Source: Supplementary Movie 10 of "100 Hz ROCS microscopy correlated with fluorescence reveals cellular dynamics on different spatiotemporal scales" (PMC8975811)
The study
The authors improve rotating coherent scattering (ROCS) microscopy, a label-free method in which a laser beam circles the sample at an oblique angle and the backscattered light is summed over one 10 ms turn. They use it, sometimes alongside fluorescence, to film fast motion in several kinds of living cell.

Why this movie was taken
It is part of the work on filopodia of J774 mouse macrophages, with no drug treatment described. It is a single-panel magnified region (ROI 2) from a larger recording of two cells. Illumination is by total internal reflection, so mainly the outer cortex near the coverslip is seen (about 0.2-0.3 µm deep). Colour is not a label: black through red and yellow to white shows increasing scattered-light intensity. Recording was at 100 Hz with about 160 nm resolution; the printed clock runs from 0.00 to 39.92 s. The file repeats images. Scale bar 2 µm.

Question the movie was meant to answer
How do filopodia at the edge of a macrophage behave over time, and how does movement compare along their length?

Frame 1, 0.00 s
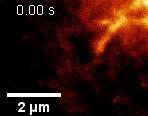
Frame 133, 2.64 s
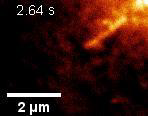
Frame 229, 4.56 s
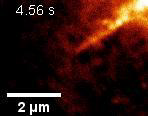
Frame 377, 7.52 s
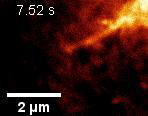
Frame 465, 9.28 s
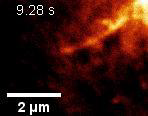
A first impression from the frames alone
Sideways mobility does not rise with length: free root pivot when short, almost locked at middle length, then distal flexing when longest. Seen (notes' measurements): the tip swings about 0.4 µm around the root when the filopodium is about 1.6 µm long. It wanders only about 0.03 µm during the slow phase at about 2.7-3 µm. It swings 0.15-0.25 µm again at about 3.7 µm, but now only the distal third moves. Established: a passive rod clamped at one end wanders more as it lengthens, so a single fixed hinge and stiffness predicts the opposite between the first two phases. Inference: the mechanical boundary changed. The root hinge stiffened, or the shaft became supported by the glass, and the effective clamp then lay outward along the bundle. This speaks directly to the question of how movement compares along a filopodium's length.

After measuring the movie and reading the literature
Filopodium wobble does not follow its length
In one growing macrophage filopodium, sideways wobble near the tip was large when it was short, nearly absent for about 10 s at middle length and large again in its outer part when long, which suggests, without proving, that the point where it is held moved outward.

What cannot be tested comes first: there is no adhesion marker, height readout or non-adhesive surface, so whatever holds this filopodium is inferred. The full sequence was followed in one filopodium only, and the one other growing filopodium tracked did not show it.

A passive rod held at its root should wander more as it lengthens. This one did not. At 1.8 µm its near-tip part moved with a detrended SD of 45 nm, on top of a one-way rotation of about 15 degrees over 5 s. From about 10 to 20 s, at 2.9-3.2 µm, it was nearly still, 5-19 nm. At 3.9 µm the distal micrometre moved again, 45-75 nm, while the inner shaft stayed quiet. The reader's phases are real, although the early 'swing' is mainly a reorientation.

The quiet phase is not a failure of measurement. Landmarks barely move, injected 45 nm shifts are recovered, and Movie 8, another file of the same event, shows near-tip SD of 42-52 nm before 4.8 s and 13-15 nm after 9.8 s. It is confirmation, not a repeat.

The place where motion begins moved outward: about 0.9 µm at first, about 3 µm in the quiet phase, 2.7-3.1 µm later. The late shape fits a displaced boundary and not a root hinge or root clamp. Three Movie 9 filopodia of 2.4-2.9 µm ranged from still to strongly flexing, the longest being the stillest.

Contact with, or support by, the substrate is my preferred cause, at about 60%. Several measurements limit it. Mobility follows the length beyond the last quiet point (0.63-0.84), but with another boundary definition the correlation falls as low as 0.10. At 6.4 s a long overhang moved little, and at constant late length the amplitude still ranged from 31 to 58 nm, which suggests changing drive. Growth rate did not track locking. Active sweeping, known in filopodia, is therefore a serious rival or partner. The early motion cannot be assigned to a hinge or a bend.

Fig. 3c of the source already plots the searching tip and resting shaft of this filopodium, and the text says activity vanishes 1-2 µm from the tip. Scanning that ends on substrate engagement and regrowth from a tip adhesion are known. What remains is one example of a quiet middle phase and an outward-moving boundary along a single shaft.

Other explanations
1. Root hinge stiffens only. FOR: early motion reaches nearer the root. AGAINST: a stiff root alone would not be expected to hold 3.1 µm of shaft at 5-19 nm while its later distal 1 µm moves 45-75 nm (assumes thermal bending). About 10%.
2. Active motion switched on and off (twist, sweep, search). FOR: early rotation is one-way; late excursions are slow (autocorrelation 0.78 at 0.08 s, 0.6 at 0.32 s); late amplitude varies at constant length; sweeping is known. AGAINST: alone it does not explain why motion begins beyond about 2.8 µm. About 22%, and it may drive the free end under the main account.
3. Thin distal part beyond a thicker bundle. FOR: distal part is dim. AGAINST: the 2.9-3.1 µm position was first a quiet tip, later a bending transition. About 5%.
4. Drift, frozen images or codec. AGAINST: landmarks still, none frozen, injected shifts recovered, second encoding agrees. About 1%.
Caveat: lengths are visible lengths only; a tip leaving the evanescent layer would be missed.

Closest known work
NEAREST OPENED: PMC8975811 (source): same filopodium, searching tip and resting shaft. Left as new: the quiet phase at 10-20 s, the lack of dependence on total length, and the outward shift of where motion begins, in one filopodium.
- PMC5651867 (passages opened): myosin X filopodia extend, slow, then extend again from a nascent tip adhesion, often with a change of direction. Same: new growth beyond an anchor. Differs: markers, other cells, no lateral mobility; and here slow growth did not track the quiet phase.
- PMC3012734 (passages): growth-cone filopodia scan laterally until aligned on a ridge, then are stable. Differs: neurons, minutes, no profile along a shaft, no distal release.
- PMC4964612 (passages): J774 filopodium bends sideways 7 degrees in 64 ms; no length dependence.
- PMC8960877 (passages): filopodia twist and sweep; cites macrophage sweeping at 1.2 rad/s.
- PMC3791455 (passages): macrophage filopodia holding bacteria stay extended.
- PMC4167701, PMC6345628 (abstracts only): shaft and tip adhesions.

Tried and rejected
Rejected: drift, frozen images, tracker insensitivity, single-file codec effect. Root hinge is poor for both modes. Withdrawn from my first draft: that slow growth accompanies locking (growth vs SD 0.16, p=0.46). Weakened: overhang as a quantitative rule (0.10-0.84 by definition; 0.71 with a fixed site after 9.6 s, where it ranks the same as length). A first Movie 8 track used a misplaced axis and gave nothing usable; after registration it worked. Movie 11 gave no second example.

